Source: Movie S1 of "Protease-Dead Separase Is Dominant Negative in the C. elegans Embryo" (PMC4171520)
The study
Separase is a protease that cleaves cohesin at anaphase and also has roles in membrane trafficking. The authors made transgenic C. elegans carrying a protease-dead separase (SEP-1 C1040S, called SEP-1PD) fused to GFP under the maternal pie-1 promoter, in animals that keep their normal separase gene, to examine where it goes and what it does in embryos.

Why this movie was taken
It is part of the basic description of the mutant protein's localization; a companion movie shows wild-type SEP-1::GFP. A newly fertilized embryo is filmed in meiosis I. Meiotic embryos were imaged in utero in levamisole-immobilized young adults, on a spinning disc confocal (60X); neighbouring material may be in view. Green: SEP-1PD::GFP. Red: H2B::mCherry (histone, marks chromosomes). Worms had been off the gfp RNAi that silences the transgene for 5 generations. Single panel, maximum projection of selected 1 µm z-slices chosen to display cortical granules and chromosomes. One image every 20 s; no clock or scale bar.

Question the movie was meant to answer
Where is protease-dead separase in the embryo during meiosis I, relative to the chromosomes and the cortex, and does this change over time?

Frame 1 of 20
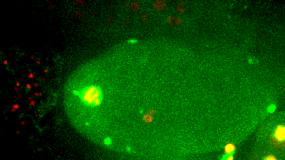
This is a just-fertilized C. elegans embryo completing female meiosis I inside its mother. The oocyte chromosomes, marked by H2B::mCherry, are held on a small acentrosomal spindle near what is probably the future anterior end. The red puncta just beyond that end are probably sperm in the spermatheca.

Normally, separase is restrained by securin until the anaphase-promoting complex destroys securin. Separase then cleaves cohesin so that homologs part. From other work, wild-type separase also moves to cortical granules at anaphase I and promotes their exocytosis, which helps build the eggshell [PMC10760073]. SEP-1PD cannot cut, but endogenous separase is still present. The movie therefore asks whether the inactive protein can still find these sites, and when.

At this moment, SEP-1PD is concentrated on and around a single compact chromosome mass, with a short extension toward the nearby cortex. The rest is spread through the cytoplasm, apart from a few bright foci at the embryo's edge. These foci, and perhaps the extension, are probably linear elements: before anaphase, wild-type separase shares these cortical structures with securin and kinetochore proteins [PMC10760073]. The wild-type companion embryo shows similar sparse foci before its granules load. With the chromosomes unseparated and no granule pattern, the embryo is most likely in prometaphase or metaphase I. The small histone-positive body deeper inside could be sperm chromatin, but I cannot confirm that.

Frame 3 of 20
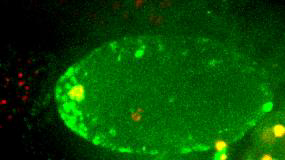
SEP-1PD has shifted from the spindle region and cytoplasm toward the cortex, before any separation of homologs is visible. Within about 20 s, the halo and extension around the chromosomes disappear, leaving signal tightly on the chromosomes, while faint patches appear near the adjacent cortex. Over the next 20 s, these become dense clusters at the spindle end, with sparser patches around the rest of the periphery. The deeper cytoplasm dims, which fits recruitment from a soluble pool, although changing slice selection could contribute.

The H2B mass remains single but is more compact and closer to the cortex, consistent with spindle shortening and rotation as the anaphase-promoting complex becomes active. That same switch probably triggers the relocation: other work finds that the complex is required for it, and that separase loads onto granules within about 30 s after anaphase onset [PMC10760073]. Anaphase may therefore already be starting, with the homologs still too close together, or overlapping along the line of sight, to be told apart. The irregular clusters are probably cortical granules gathering SEP-1PD, although no granule marker confirms it. Reaching the cortex therefore does not require this molecule's own proteolytic activity, though endogenous separase could assist.

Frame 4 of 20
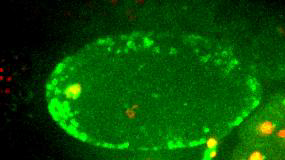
SEP-1PD recruitment is now spreading around the whole embryo. Within 20 s, the sparse patches along the sides and at the pole opposite the spindle have become strings of bright foci, while the spindle end, which filled first, stays densely loaded. Some clusters now resolve into separate, rounded bodies, favouring vesicles such as cortical granules over a continuous membrane sheet. The protein is probably binding granules already stationed beneath the plasma membrane, since no streams of labelled vesicles cross the interior. The cortical signal persists, so there is no sign yet of exocytosis.

The oocyte chromosomes remain one mass, without visible homolog separation, and have moved no closer to the cortex. SEP-1PD still coats them and extends past the H2B signal on the cortex-facing side, perhaps onto kinetochores or spindle material. The deeper histone-positive body carries little SEP-1PD, so chromatin alone does not recruit it; the meiotic chromosomes probably supply a specific binding site.

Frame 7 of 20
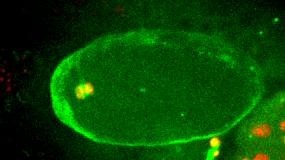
Anaphase I is now visible: the H2B mass, still single 20 s earlier, becomes two closely spaced sets in line with the nearby cortex. Endogenous separase is presumably cleaving the cohesin that held the homologs together, so SEP-1PD has not prevented separation from starting. Cleavage could have begun earlier, since the cortex loaded about 80 s before. SEP-1PD coats both sets and fills the gap between them, which probably reflects early central spindle binding.

The rounded cortical bodies lose their identity before this split appears. They become smaller and less distinct over the first 40 s, and SEP-1PD now forms a nearly continuous, finely textured layer with a few foci left along the sides. Where the surface is seen edge-on, the layer is a thin line hugging the embryo's outline; the broad band at the spindle end is probably the curved surface seen through several projected slices, not a thicker store of vesicles. SEP-1PD may therefore lie largely along the plasma membrane, left there by fusing granules or recruited directly. Crowded small granules just beneath the membrane would look similar. In the wild-type companion, the granules stay distinct for more than a minute after the split and their signal vanishes with them; here the bodies go but the signal stays, so I cannot say whether they have been released.

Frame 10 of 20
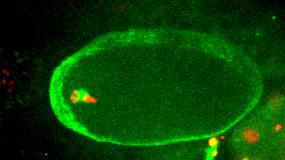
Anaphase I is progressing, and SEP-1PD is moving from the chromosomes to the central spindle. The H2B sets draw apart over 60 s, their spacing nearly doubling and the outer one nearing the cortex, while SEP-1PD fills the widening gap and fades from the sets, especially their pole-facing sides. It is probably binding midzone microtubules or associated proteins. The inner set stretches into a SEP-1PD-poor tail, perhaps from chromosome orientation or uneven segregation; I cannot tell which.

The cortex also buckles: shallow infoldings appear in several places and deepen, then mostly relax by the last frame. This fits the actomyosin-driven ingressions known to form across the whole oocyte surface in anaphase I around polar body extrusion [PMC10569601]. A faint SEP-1PD strand briefly links a fold to the midzone, but could be folded membrane seen in projection. No polar body has formed.

The cortical layer becomes more even and stays bright. It follows the folds as a single thin line, so SEP-1PD is on the plasma membrane or tightly beneath it. Because separate granules are no longer resolved, the bright layer shows that SEP-1PD remains at the cortex; it does not show that granules remain unreleased.

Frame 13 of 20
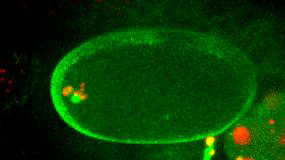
Late anaphase I is losing its simple axial arrangement: SEP-1PD condenses from a band between the chromosome sets into a dense round body, which slips to one side of the line joining them. This probably reflects midzone microtubules and their associated proteins bundling together as the spindle tilts, perhaps towards a midbody. Projection could exaggerate the sideways shift.

The inner set opens into several H2B bodies, some beside the SEP-1PD body and one farther away. The earlier tail was therefore more likely several chromosomes overlapping than one stretched mass. The outer set stays compact near the cortex and retains some SEP-1PD. The sets have not clearly moved farther apart, so separation may have slowed, but no chromatin has been extruded.

The cortex smooths within about 20 s, suggesting that contractility has eased. Its SEP-1PD layer becomes finer and somewhat fainter but remains continuous about two minutes after separation became visible. The dimming is only slightly more than that of the neighbouring embryo, so bleaching could explain much of it. The persistence shows that SEP-1PD is still held at the cortex, on membrane or on fine granules; by itself it does not show that exocytosis is late.

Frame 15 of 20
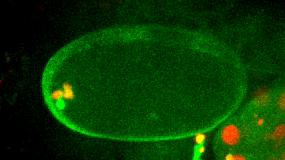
SEP-1PD is leaving the axis of the anaphase spindle and reloading onto chromosomes. Its dense midzone body slips out from between the chromosome sets over both 20 s steps, ending beside the outer set and close to the cortex, with little or no H2B. It is probably a bundled midzone or midbody remnant that has detached or swung aside as the spindle tilts.

The inner set gathers from scattered bodies into one compact mass. Its H2B brightens as it compacts or comes into focus, but SEP-1PD rises more than H2B does, so real reloading is likely, perhaps in preparation for meiosis II. The two sets are now slightly closer, and H2B briefly bridges them. This could reflect tilting, lagging chromatin or a relaxing spindle. The outer set remains inside the cortical layer, with no polar body visible.

The cortical layer dims around the spindle end and along one side, while the side seen most sharply edge-on hardly changes. Neither uniform bleaching nor synchronous release explains that pattern; regional loss of SEP-1PD would, although slow drift of the embryo through the chosen slices could contribute. Much signal remains about 160 s after separation appeared, by which time the wild-type companion has lost nearly all its labelled granules. SEP-1PD thus stays at the cortex longer here, whether or not its granules have been released.

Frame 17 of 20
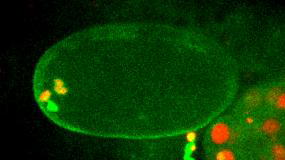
The embryo is losing its cortical SEP-1PD while the two chromosome sets part cleanly. Over both 20 s steps the cortical layer dims, most around the spindle end, where its signal above cytoplasm drops by about a third, yet SEP-1PD stays bright on the chromosomes and the midzone-derived body. The neighbouring embryo barely dims, so bleaching alone fits poorly. SEP-1PD could be dissociating from the plasma membrane, or small granules too fine to resolve could be releasing gradually; no single fusion event or gap outside the embryo is visible. A rim persists about 200 s after separation appeared, later than labelled granules last in the wild-type companion, where the outer chromosome set has by this stage also moved outside the main cell outline.

The H2B bridge disappears and the gap between the sets widens again, so the earlier contact was more likely overlap or a transient link than failed segregation. The outer set now abuts the cortex, probably positioned for polar body extrusion, though none has pinched off. The inner set stays two-lobed and retains SEP-1PD. The dense SEP-1PD body becomes angular, tapering toward the outer set, perhaps because remnant microtubules still tether it there.

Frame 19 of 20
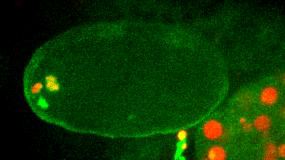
The embryo is now sorting SEP-1PD unequally between its two chromosome sets. Over both 20 s steps the outer set, probably destined for the first polar body, loses SEP-1PD relative to H2B, while the inner set stays richly coated. The inner chromosomes may be keeping or regaining binding sites for meiosis II. Local loss of separase near the cortex is another possibility, and slice selection could exaggerate the contrast.

The outer set also shifts along the cortex, away from the dense SEP-1PD body, leaving a clear gap. This weakens my idea that remnant microtubules tether the two. A narrow space now separates the outer set from the cortical rim, so its earlier contact was not stable, and no polar body is visible.

Cortical SEP-1PD thins to a faint, fairly even line about 240 s after separation appeared. Continued slow granule release or dissociation would fit; the remaining line could be plasma membrane or unreleased granules. Slight rippling along one side may be weak contraction or maternal movement.

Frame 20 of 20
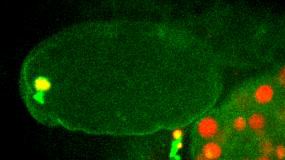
The embryo ends the movie with its polar body still not visible and its chromosomes in an ambiguous state. Within 20 s, the two H2B sets give way to one rounded mass, strongly coated with SEP-1PD. It lies closer to the cortex than the inner set did, with the dense SEP-1PD body now against it. The sets could have recoiled together after failed extrusion, but rotation stacking them in depth, or the outer set leaving the chosen slices, would look much the same. Overlap alone would not make SEP-1PD brighter in a maximum projection, so refocusing, rotation or new loading must add to it. I cannot call this failed segregation.

The cortex ripples more, and the rim splits into two contours in places near both ends. The neighbouring embryo keeps its slow drift and appearance, so this is probably a change in this embryo's own surface: contraction, or the surface drawing away from an outer covering. In the wild-type companion, similar extra contours appear as the granules are lost, about 120-140 s after separation; here they appear at about 260 s. Cortical SEP-1PD is now a thin residue. Protease-dead separase therefore reached chromosomes, midzone and cortex, then left the cortex slowly. Late surface separation fits delayed or weakened granule release, but one embryo of each kind and no cargo marker cannot establish it.

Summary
At meiosis I, APC/C activation normally frees separase to cleave cohesin and promote cortical granule release. SEP-1PD cannot cut, but endogenous separase remains present. At 0 s SEP-1PD surrounded one chromosome mass, filled the cytoplasm and marked a few cortical foci, probably linear elements. By 40-60 s it had left much of the cytoplasm and loaded onto rounded cortical bodies, first near the spindle and then around the embryo, while still coating the chromosomes. By 120 s these bodies had given way to a continuous thin layer and the homologs had visibly begun to separate. The cortex briefly buckled at 140-160 s, and SEP-1PD filled the midzone by 180 s. By 240 s the midzone signal had condensed into a dense body, which then slipped aside. The cortical layer faded gradually from 240 to 380 s, while the inner chromosome set regained SEP-1PD. At 380 s only one H2B mass was visible beside the dense body, the surface showed a second contour, and no polar body had been seen.

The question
Protease-dead separase occupies both chromosomes and cortex, and its distribution changes with meiotic stage. It coats chromosomes before visible separation (frames 1-6), loads onto the cortex about 80 s before that separation appears (frames 3-4), and shifts partly to the midzone during anaphase (frames 7-10). It is strong again on the inner set from frame 15, and cortical signal falls to a thin residue by frame 20. The putative sperm chromatin carries little. True anaphase onset may precede the visible split, since wild-type separase loads onto granules about 30 s after onset [PMC10760073].

The wild-type companion differs. There the split is visible just before granules load; the granules stay distinct, then nearly all disappear by about 160 s after the split, and the outer chromosome set moves outside the main cell outline by about 120-140 s. Here the bodies blur early, but a cortical layer persists beyond 200 s and no extrusion is seen by 260 s. SEP-1PD therefore leaves the cortex late. Whether granule release is late is less certain, because the layer may be plasma membrane, no cargo marker is present, and this is one embryo of each kind. Other work does report that protease-dead separase inhibits this exocytosis [PMC10760073].

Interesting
1. The dense SEP-1PD body leaves the spindle axis and persists almost free of H2B (frames 13-20). The wild-type companion shows no such off-axis body, only a narrow band between the sets. It may be a collapsed midzone or midbody remnant, or an aggregate of inactive protein. I am confident it exists, but not what it is. Imaging tubulin and a midzone marker such as AIR-2 or ZEN-4 in several embryos of each genotype would distinguish these.

2. The two H2B sets become one visible mass without a polar body being seen (frames 19-20). Failed extrusion is possible, but so is rotation, overlap or loss from the chosen slices. Confidence in failure is low. Full z-stacks with a membrane marker, followed through meiosis II with chromatin counts, would test it.

3. Rounded cortical bodies become a thin layer before the split is visible, without losing cortical signal (frames 4-7). SEP-1PD may stay on the plasma membrane after granules fuse, perhaps because it binds a substrate it cannot cut, or it may spread over unreleased granules. The sequence is fairly secure; the cause is a guess. Following CPG-2 cargo and a plasma membrane marker together with SEP-1PD would separate these.

